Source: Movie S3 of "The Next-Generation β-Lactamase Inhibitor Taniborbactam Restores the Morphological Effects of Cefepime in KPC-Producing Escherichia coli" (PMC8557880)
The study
The authors use E. coli CDC-0001, a strain producing the KPC-3 carbapenemase, and follow growth, killing and cell shape under cefepime, taniborbactam or both. Cefepime binds penicillin-binding proteins, mainly PBP3, which is needed to build the septal cell wall.

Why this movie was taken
It is a control for the movies of the combination, with taniborbactam and no cefepime. Three panels: 4 µg/mL (left), 8 µg/mL (middle) and 16 µg/mL (right). The labels give only the concentration; the drug is inferred mainly from the file order, as another movie uses the same three concentrations of cefepime. Phase microscopy, no fluorescent marker, ×40 objective; live cells under a 1% nutrient agarose pad containing the drug, at room temperature. Imaged every 3 min; printed clock (h:min) runs from 00:00 to 08:00. No scale bar is visible in the frames provided.

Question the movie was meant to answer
How do the growth, division and shape of these cells behave over time with the inhibitor alone, and does this depend on its concentration?

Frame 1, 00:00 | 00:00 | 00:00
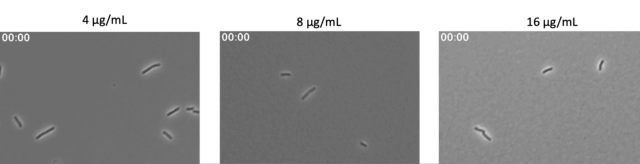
These are *E. coli* rods enclosed by a peptidoglycan wall that they must enlarge and divide in step. In *E. coli* generally, the elongation machinery with PBP2 inserts wall along the sides, then FtsZ assembles at midcell and PBP3 builds the septum that separates the daughters. KPC-3, which works in the periplasm, protects these enzymes by hydrolysing β-lactams. Taniborbactam, a boronate, occupies the KPC-3 active site, but with no cefepime here there should be no β-lactam for the enzyme to destroy. The control therefore asks whether the inhibitor itself disturbs wall synthesis: blocked PBP3 would be expected to give filaments, blocked PBP2 rounded cells, and a failing wall bulges or lysis.

At time zero the cells are scattered singly or in pairs, and all are rods. Their bodies are uniformly phase-dark, as expected of dense, intact cytoplasm, with no spheres, bulges or pale ghosts. At 8 µg/mL one rod is clearly longer than its neighbour, probably because the population is unsynchronised and it is nearer division. The kinked pair at 16 µg/mL is probably two daughters still joined or just separated. More cells start in the 4 µg/mL field, so later crowding must be judged against these founders. One frame cannot yet show growth or any dose effect.

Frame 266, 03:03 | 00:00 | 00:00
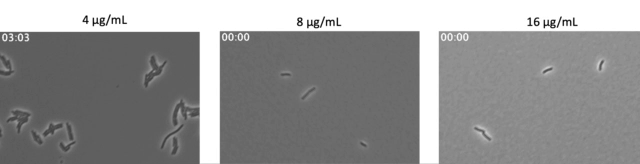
At 4 µg/mL the cells grow and divide, so PBP2-dependent elongation and PBP3-dependent septation are evidently both working in most of them. The founders visible in full have split by 00:30, probably because many were already close to division. Daughters divide again at various times between about 00:36 and 02:00, then once more in several lineages, giving clusters by 03:03. That suggests a cycle of roughly an hour. For the first 40 minutes the agarose holds the cells only loosely: sisters jump and turn after septation, and a few rods absent at 00:00 drift in and settle, so not every later cell descends from the founders in view. Once held, daughters slide alongside one another.

One daughter is an exception: it lengthens about sevenfold between 00:27 and 03:03 into a smooth, curved filament with no visible constriction, while its sister divides beside it by 01:36. Its length doubles about every 56 minutes, so wall growth keeps its normal pace and only division is missing. Because its neighbours divide in the same drug, a chance block such as an SOS response is more likely than general PBP3 inhibition, though the frames cannot show the cause. No cell bulges or lyses.

The 8 and 16 µg/mL recordings are still held at 00:00, so their stillness is not growth arrest.

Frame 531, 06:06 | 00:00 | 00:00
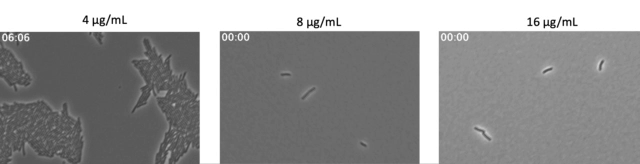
At 4 µg/mL the filament finally divides, so its block on septation was temporary. It kinks about a quarter of its length from one end at about 03:06 and splits there by 03:12. The short product slides back along the long one, more breaks appear from about 04:06, and by about 05:00 the lineage is a bundle of stepped rods. Septation therefore returned in the same drug, which argues further against general PBP3 inhibition; an off-centre cut is what a long cell with several possible division sites would make.

The other lineages keep dividing, turning clusters into packed microcolonies. They grow about 2.6-fold from 03:03 to 04:36, a doubling time near 70 minutes, so absolute expansion looks ever faster, as continuing exponential growth predicts. The four neighbouring clusters make contact by about 04:03 to 04:36, their gaps fill by 05:36, and by 06:06 they form one nearly continuous sheet. On the other side of the field the upper colony touches the lower one at about 05:42 and is broadly joined to it by 06:06. Elongating cells probably push one another outward under the agarose, aligning locally, while a few rods project from the margin. The bright specks between cells are most likely spaces or phase halos; I see no bulging or ghosts.

The other two recordings remain at 00:00, leaving dose dependence untested.

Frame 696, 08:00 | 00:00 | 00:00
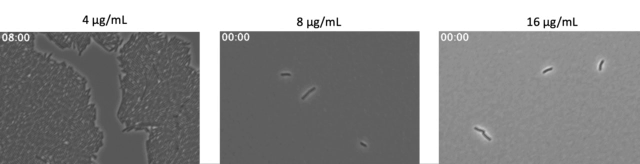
At 4 µg/mL the cells go on adding wall and dividing through the eighth hour, so the inhibitor alone has stopped neither process in most of them. The two left-hand microcolonies meet at about 06:45 and are one sheet by 07:03. The right-hand colony fills the notches between its projecting rods, and other clusters grow in along the upper edge. By 08:00 only a narrow cell-free channel separates the sheets. Their facing margins advance steadily, probably as interior growth pushes the outer cells outward. The colonies now run out of view, so the visible area cannot show whether the doubling rate holds or crowding and nutrient depletion are starting to slow it.

Cells resolved at the margins remain rods; I see no widespread filamentation, rounding or lysis. Inside the right-hand sheet a few dark, partly rod-shaped patches appear from about 07:18 and persist. They are probably cells squeezed over or under their neighbours: *E. coli* microcolonies under agarose are known to leave the plane once crowding pressure is high enough (PMC4208374). Denser or damaged cells would look similar in phase contrast.

The 8 and 16 µg/mL recordings are still at 00:00, so dose dependence remains untested.

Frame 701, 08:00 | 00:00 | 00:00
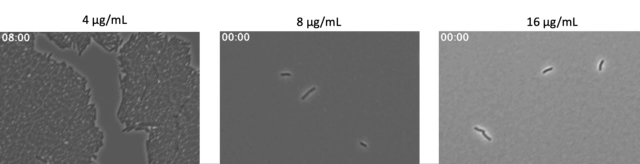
No biological time passes here: all three clocks are unchanged, with the 4 µg/mL recording at its 08:00 endpoint and the other two still at 00:00. The unchanged cells therefore say nothing about growth arrest, and the empty agarose beside the 8 µg/mL founders stays empty.

What stands is the 4 µg/mL result: over eight hours a few rods became dense sheets, so elongation and PBP3-dependent septation kept running in most lineages with the inhibitor present. That fits a molecule that occupies KPC-3 without appreciably disabling the penicillin-binding proteins, although without an untreated control here a modest slowing of growth would go unnoticed.

The founders at 8 and 16 µg/mL are still intact, phase-dark rods at their starting point. If higher doses did reach PBP3, their descendants should lengthen without dividing; if not, they should repeat the clusters and sheets seen at 4 µg/mL.

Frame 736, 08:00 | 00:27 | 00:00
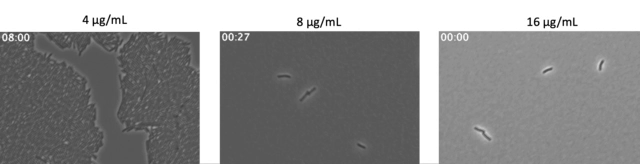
At 8 µg/mL the cells have started to grow, and the long founder completes a division. This supports the earlier guess that it was simply nearer division than its neighbours. It lengthens until about 00:15, when it bends at midcell, shows a notch by 00:18, and by 00:27 its halves are offset, their new poles slipping past each other. The septum has probably split, with amidases cutting the shared wall. From then on the outer poles stay where they are, so the daughters' elongation goes into sliding their inner ends side by side. The agarose evidently holds these cells more firmly than the first founders at 4 µg/mL, whose sisters came apart and jumped about.

The shorter rod beside it lengthens by roughly 40% without a visible constriction, and the distant small rod by about a third. Side-wall synthesis is therefore active in both, at a rate that fits a doubling time of about an hour. None bulges or rounds.

This first division is weak evidence about PBP3, because its septum may have been partly built before exposure. Divisions of the daughters will be a better test. The 4 µg/mL recording is held at its end, and 16 µg/mL has not begun.

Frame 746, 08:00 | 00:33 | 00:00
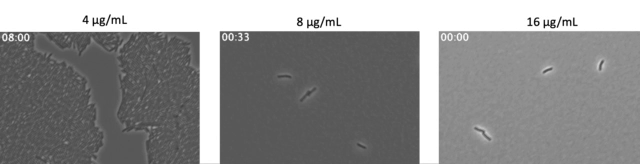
At 8 µg/mL the two sisters keep sliding along each other as they elongate. Their overlap roughly doubles between 00:27 and 00:33, while the distance between their outer poles does not change. Each daughter's growth is therefore taken up by its inner end passing its sister, rather than by pushing the far poles outward, probably because side contact and the agarose hold the outer ends. The overlap has grown steadily since the notch appeared, so this is continuing growth and not a single snap at separation.

The upper rod gains about 8% in length, close to the 7% that a one-hour doubling predicts, and the distant small rod also lengthens slightly. No new division begins: the upper rod still shows no clear constriction, and the distant rod remains a single short cell. All the cells remain slender, phase-dark rods, so the envelope looks intact, but this brief interval adds no real test of PBP3. The other two recordings are still paused.

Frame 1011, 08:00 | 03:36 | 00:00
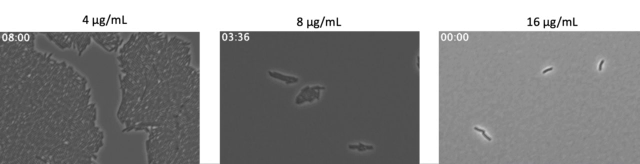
At 8 µg/mL the remaining founders and then the daughters divide. The upper rod splits by about 00:42 and the distant small rod by about 00:57, each after lengthening by half or more. The better PBP3 test comes from the first sister pair: having separated at about 00:18, both daughters show new constrictions by about 01:20 and break into shorter rods by 01:33 to 02:06. Those septa were built about an hour after the previous division, so they were very probably begun and finished in the drug's presence. The pair's lineage is a packed multicellular cluster by 02:33.

Each visible lineage covers roughly five to seven times its earlier area by 03:36. That suggests a doubling time of 75 to 90 minutes, somewhat slower than the hour that rod lengths gave, but overlapping and packed cells make area a rough measure. The distant lineage's swollen middle is probably overlapping daughters rather than a bulging wall, and the rod projecting from the largest cluster has probably been pushed outward by its neighbours. I see no long filaments, rounding or lysis, though individual cells inside the clusters are unresolved. The 16 µg/mL recording has not begun.

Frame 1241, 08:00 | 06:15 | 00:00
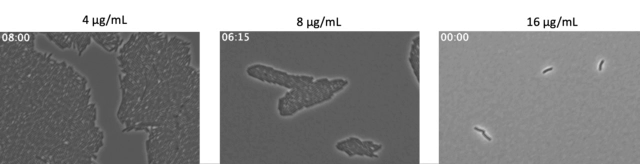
At 8 µg/mL the lineages keep growing as packed microcolonies, so wall synthesis and division evidently continue into the seventh hour. The clusters seen whole cover roughly five to six times their 03:36 area by 06:15. That fits a doubling time of about 60 to 70 minutes, somewhat faster than before and back near the hour given by single-rod lengths, so the drug causes no visible slowing, although area alone cannot count divisions. The distant lineage's swollen middle develops into a broad, ragged cluster without lysing, which supports overlapping daughters over a bulging wall.

The rod that projected from the largest cluster is absorbed by 04:03 as neighbours fill in beside it. The two closest colonies then approach, touch near 05:24 to 05:48, and join broadly by 06:15. They still keep their elongated forms and separate axes, probably because cells inherit their mothers' alignment and push mainly lengthwise. I see no long filaments projecting from the margins, and no rounding or ghosts, but packed interior cells are unresolved. The 16 µg/mL recording remains at 00:00.

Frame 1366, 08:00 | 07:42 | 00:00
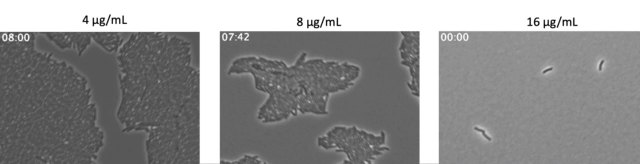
At 8 µg/mL the cells keep adding wall and multiplying: the merged colony and its lower neighbour each cover a little over twice their 06:15 area by 07:42. That still fits a doubling time near 70 to 80 minutes, so I see no late-onset inhibition.

Crowding now changes how the colony expands. Its two parent axes blur as the notch between them fills, trapping bright pockets that are probably cell-free gaps. Along the lower edge a new lobe pushes out from about 06:42, and a cleft deepens beside it, probably where blocks of differently aligned rods press apart. A dark patch appears in the upper arm by 06:30 and enlarges, with others following centrally. Cells are probably being squeezed into a second layer, as in other confined *E. coli* colonies, though denser or damaged cells remain possible.

One rod projects progressively from the upper margin, smooth and unbulged but not filament-long. Resolved edge cells remain rods. The other recordings are paused.

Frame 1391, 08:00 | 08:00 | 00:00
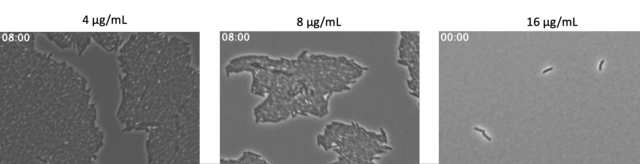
At 8 µg/mL the cells are still growing when the recording reaches its eight-hour endpoint. The merged colony pushes both tips outward and its lower neighbour also enlarges, by very roughly 15 to 20% in 18 minutes, which is compatible with the earlier doubling estimate and gives no hint of arrest.

Neighbouring cells advance into the notch beside the projecting rod, so less of it stands free by 08:00; it is being overtaken by the margin, much as the earlier projecting rod was. Inside the colony, the dark streak in the upper arm lengthens and the central patches become more distinct, some rod-shaped. That strengthens the idea of cells squeezed over or under one another, though phase contrast cannot show depth.

Edge cells remain rods, without bulging or ghosts. As at 4 µg/mL, then, most lineages sustain elongation and division; the smaller sheets here cannot be read as a dose effect, because fewer founders started. The 16 µg/mL recording has still not begun.

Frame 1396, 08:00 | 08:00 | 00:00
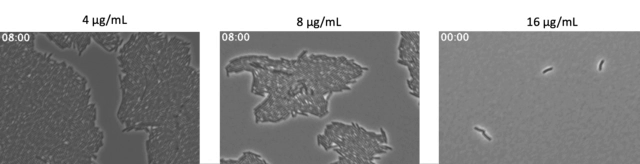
No biological time passes here: the 4 and 8 µg/mL recordings rest at their 08:00 endpoints and the 16 µg/mL founders are still at 00:00, in the same places and with the same lengths. Their stillness says nothing about growth arrest at the highest dose.

The kinked pair at 16 µg/mL does show two slender, phase-dark rods whose facing poles are slightly offset, much like the sisters at 8 µg/mL at 00:27. They have therefore probably finished, or nearly finished, a septum that was largely built before exposure, so completing this separation would say little about PBP3. The stronger test will be whether these daughters and the two lone rods build new septa in the drug. With so few founders, the eventual colony area should be compared per lineage, not with the crowded 4 µg/mL field.

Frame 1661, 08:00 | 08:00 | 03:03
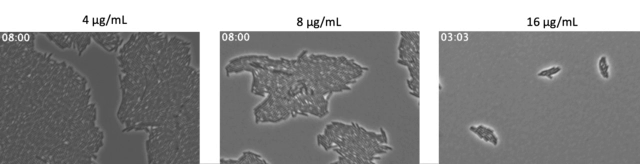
At 16 µg/mL the cells elongate and divide as they did at the lower doses, so even the highest concentration leaves PBP2-dependent growth and PBP3-dependent septation working. The curved rod bends sharply from about 00:15 and splits by about 00:30. The other lone rod lengthens first, shows a notch by about 00:33 and has overlapping daughters by about 00:40. Both divisions come too early to be a strong PBP3 test, since their septa were probably begun before exposure. The better evidence is the next round: the original pair, sliding together by 00:30, breaks into several short rods between about 01:30 and 02:03, and the other daughters follow, so new septa are completed in the drug.

By 03:03 each founder or pair has become a compact cluster covering roughly four and a half times its starting area, suggesting a doubling time near 80 to 85 minutes, close to 8 µg/mL over its first hours within this rough measurement. Daughters again pack side by side, and another lineage grows into view at the left edge. No filament, bulge or ghost is visible, though cells inside the clusters are barely resolved.

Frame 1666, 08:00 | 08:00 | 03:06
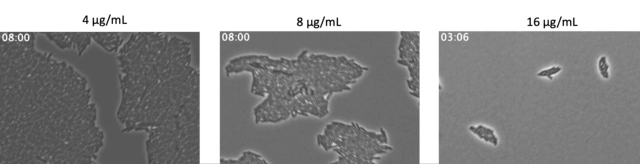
At 16 µg/mL the three clusters show no resolvable change in these three minutes, which is what their biology predicts. At the doubling time of roughly 80 minutes suggested earlier, each lineage would gain only about 2 to 3% in area, too little to detect here, so the stillness is no sign of arrest. The cells have probably continued inserting side wall, but no new constriction or separation can be identified.

The clusters keep the same tapered outlines, with sisters packed side by side, and their edge cells stay phase-dark without bulging or fading. That rules out an abrupt lysis of these visible cells but adds no test of PBP3. The slight overall brightening around the clusters is illumination, not a change in the cells. The 4 and 8 µg/mL recordings remain at their endpoints.

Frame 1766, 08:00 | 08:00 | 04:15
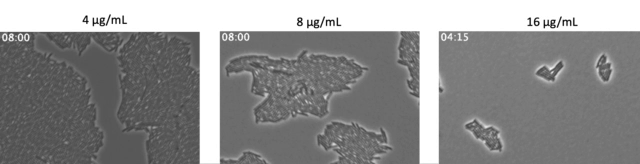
At 16 µg/mL the cells keep growing, and their lineages begin to fold into differently aligned blocks. Each cluster about doubles its area over these 69 minutes, a little faster than over the first three hours, so there is no delayed arrest.

In the upper middle lineage, rods first lie nearly along one axis. The cluster bends by about 03:42, and a cleft opens by 04:06 and widens by 04:15, leaving a broad bundle of short parallel rods angled against a slender arm of parallel rods. Rods elongating against one another probably buckled the cluster, while side contacts held each bundle together. The small projecting cell ends up near the junction. The right-hand lineage also develops a notch by 04:06, and the lower cluster becomes stepped.

The slender arm's rods look longer, but they could be predivisional or joined end to end, so I would not call them filaments. Resolved cells stay straight and phase-dark, without bulging or lysis.

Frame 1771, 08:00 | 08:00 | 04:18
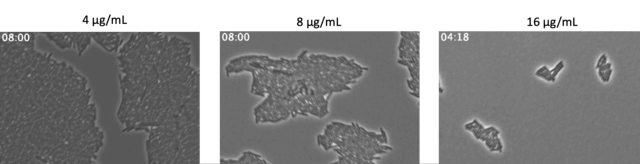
At 16 µg/mL the three lineages show no resolvable growth or new division in these three minutes. With a doubling time near 70 minutes, each should add only about 3% to its area, so the stillness does not indicate arrest.

In the folded upper middle lineage, the broad bundle keeps its short parallel rods in register, and the cleft separating it from the slender arm stays open at much the same angle. The fold has therefore neither closed nor visibly sprung wider. Probably the rods in each bundle stay held by side contacts and the agarose, and the angle will change only as further elongation builds up force between the bundles.

The resolved edge cells remain straight and phase-dark, without bulging or fading, so none of them has lysed abruptly, but the interval adds no new test of PBP3. The 4 and 8 µg/mL recordings remain at their endpoints.

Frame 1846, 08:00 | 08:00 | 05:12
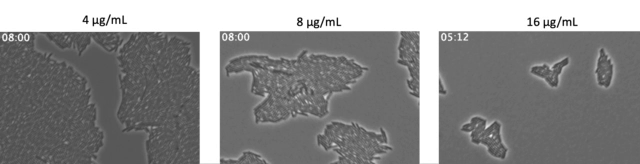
At 16 µg/mL the cells keep elongating and multiplying, and the clusters' shapes now depend on how each block of rods pushes on its neighbours. Each cluster gains roughly 75 to 85% in area in 54 minutes, a doubling time near 65 minutes with no delayed inhibition.

In the folded lineage, rods fill the base of the cleft and a third lobe pushes out below the junction, so the V becomes a Y by 05:12. The broad bundle's even edge breaks into steps, probably as daughters separate and slip past one another. The slender arm thickens and its outline becomes stepped, favouring predivisional or end-to-end rods over filaments.

The right-hand lineage does the reverse: its notch fills by about 04:54, leaving a longer, compact spindle. The lower cluster's notch deepens from about 04:39 between diverging blocks, and the bright spot inside is probably a cell-free gap. I see no bulging or lysis at the margins.

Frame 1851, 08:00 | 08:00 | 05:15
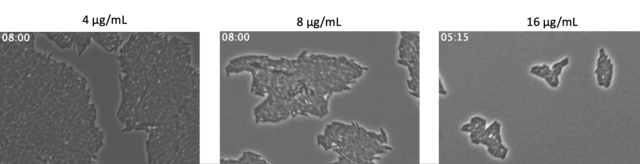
At 16 µg/mL the cells show no resolvable growth, division or rearrangement in these three minutes. At a doubling time of about 65 to 70 minutes each lineage should add only about 3% to its area, so this is no sign of arrest and no new test of PBP3.

The folded lineage keeps all three lobes and its open upper cleft. The blocks therefore neither spring apart nor relax, which suggests that their shape changes gradually as rods elongate, with side contacts and the agarose probably holding them between times. The right-hand spindle keeps its stepped flank, where rod poles end at staggered positions, as expected of daughters that have slid past one another. The bright spot near its lower end also persists unchanged, so it is more likely a small cell-free gap than a cell losing its contents.

Resolved edge cells stay phase-dark and unbulged. The 4 and 8 µg/mL recordings remain at their endpoints.

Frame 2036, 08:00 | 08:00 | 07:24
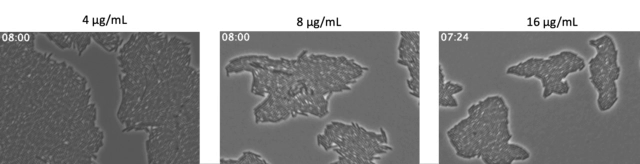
At 16 µg/mL the lineages keep elongating and multiplying, each reaching roughly three and a half to four times its area in 129 minutes. That fits a doubling time near 65 to 70 minutes, so the highest dose still shows no delayed arrest and no clear difference from 8 µg/mL.

Growth now fills the folds made earlier. In the lower cluster, rods close the upper notch and the internal bright gap by about 05:57, supporting a cell-free space there. The main block becomes a broad sheet, while one lobe stays distinct behind a persistent cleft. From about 07:09 a small dark spot appears inside this sheet and slowly darkens, probably a cell pressed out of the single layer, as at 8 µg/mL. The Y-shaped lineage loses its upper cleft by about 06:39 as its slender arm broadens, but its third lobe keeps extending. The spindle lengthens, and its upper end bends by about 06:51, probably as rods at the end are pushed out of line. By 07:24 only a narrow channel separates these two colonies.

Resolved edge cells, including a short rod projecting from the third lobe, show no filamentation, bulging or lysis; packed interior cells remain unresolved.

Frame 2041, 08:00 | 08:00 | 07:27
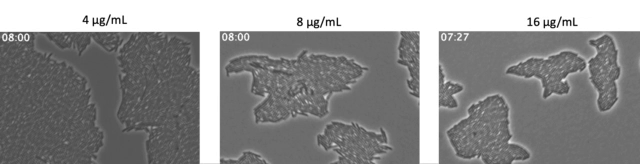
At 16 µg/mL the cells at the facing edges of the Y-shaped and spindle colonies draw slightly closer, narrowing the channel between them without yet making clear contact. The Y-shaped colony's right end seems to advance a little and the spindle's flank bulges slightly toward it. Each shift is near the limit of resolution, but a doubling time near 70 minutes predicts only about 3% more area in three minutes, and the gap receives growth from both sides. Elongation throughout each colony probably pushes these edge cells outward. The bright bridge between them is where their phase halos overlap, so it does not show that the cells have joined.

Elsewhere I can resolve no new division or rearrangement. The third lobe keeps its projecting rod and open notch, the dark spot in the lower colony persists, and edge cells stay phase-dark without bulging or lysis. This interval adds no new test of PBP3, and the two lower-dose recordings remain at their endpoints.

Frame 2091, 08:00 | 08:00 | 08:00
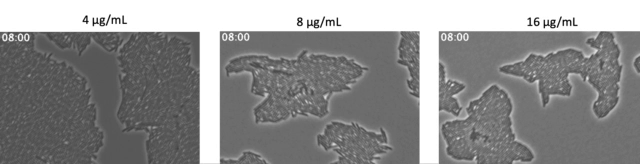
At 16 µg/mL the cells are still growing at the eight-hour endpoint. The Y-shaped and spindle colonies together gain about 17% in area from 07:27 to 07:45, which would be close to a third over the whole 33 minutes, a doubling time near 85 minutes. Rods from the two colonies bridge their channel by about 07:30, and continued growth broadens this into a wide junction by 08:00, with one short rod left protruding below.

Crowding now builds inside the colonies too. The dark spot already present in the lower colony enlarges from about 07:39 and spreads into an irregular patch by 08:00, and a rod-sized patch appears in the spindle by 07:45 and sharpens. As at 8 µg/mL, cells are probably being squeezed into a second layer. In other confined *E. coli* microcolonies the visible area grows more slowly once cells leave the plane (PMC4208374), so the slightly slower spread here may reflect that, though depth or damage cannot be judged.

Edge cells remain rods, without bulging or lysis. Across all three concentrations, elongation and PBP3-dependent division therefore continue in most lineages with no evident dose effect; the lone filament at 4 µg/mL fits no dose trend and later divided. Without an untreated control, modest slowing remains possible.

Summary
These *E. coli* grow by inserting side wall along the rod, then divide through a septum that needs PBP3. Taniborbactam should occupy KPC-3 while leaving both processes alone, and the cells behave that way. That fits its known lack of useful antibacterial activity alone (MIC 512 µg/mL or more in reference isolates, PMC7038240). The recordings play one after another, so a panel held at 00:00 is unplayed, not arrested.

At 4 µg/mL the fully visible founders split by 00:30, clusters form by 03:03, and colonies merge from about 04:03 into sheets nearly filling the field by 08:00. At 8 µg/mL the long founder divides by 00:27 and the others by about 00:57; their two nearest colonies join by 06:15. At 16 µg/mL the two lone founders divide by about 00:40; one lineage folds by 04:15, and two colonies touch at about 07:30 and fuse. Area growth suggests doubling near 70 minutes at 4 µg/mL, and at 8 and 16 µg/mL 75 to 90 minutes at first, then 60 to 70. Sisters slide past each other as they lengthen, and elongating rods probably push one another outward, creating folds and, late on, apparent second layers. Resolved cells show no bulging, rounding or lysis.

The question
With the inhibitor alone, cells keep elongating, dividing and, apart from one temporary filament, remaining rods for eight hours, with no evident dependence on concentration. The founders at 00:00, the separated sisters at 8 µg/mL 00:27, the clusters at 16 µg/mL 04:18 and the colonies at each 08:00 endpoint show this. The companion movie of cefepime alone gives the contrast: at 8 and 16 µg/mL its cells become long filaments, so the same imaging shows division failure when it occurs. Smaller final colonies at the higher doses here mainly reflect fewer founders.

The movie answers clearly for gross inhibition of growth, division or shape, but only partly for subtle dose effects: there is no untreated panel, founders are few, and packed cells are unresolved. It cannot show that KPC-3 was inhibited. The panels name no drug; the supplement's caption names taniborbactam, and the lack of widespread filaments agrees.

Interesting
First, one 4 µg/mL daughter became a filament, lengthening about sevenfold by 03:03 at a normal rate while its sister divided. It then split about a quarter of the way along by 03:12, and its products went on dividing. Only septation had stopped, and it recovered in the drug. A passing SOS response or a failed septum could explain this; filament and recovery are clear, the cause is not. An SOS reporter, FtsZ imaging and filament counts with and without drug would test it.

Second, the 16 µg/mL lineage folded into a V by 04:15 and a Y by 05:12, before its upper cleft filled. Growth pressure probably buckles aligned rods held by side contacts. I am confident of the folding, moderately of the mechanism. Varying agarose stiffness or removing surface adhesins, with single-cell tracking, would test it.

Third, dark patches appeared inside crowded colonies at every concentration, from about 07:18 at 4 µg/mL, 06:30 at 8 µg/mL and 07:09 at 16 µg/mL. Some are rod-shaped, so cells are probably being squeezed into a second layer, as known for *E. coli* under agarose (PMC4208374); confidence is moderate, because dense or damaged cells could look similar. Confocal stacks of fluorescent cells with a viability dye would separate these.

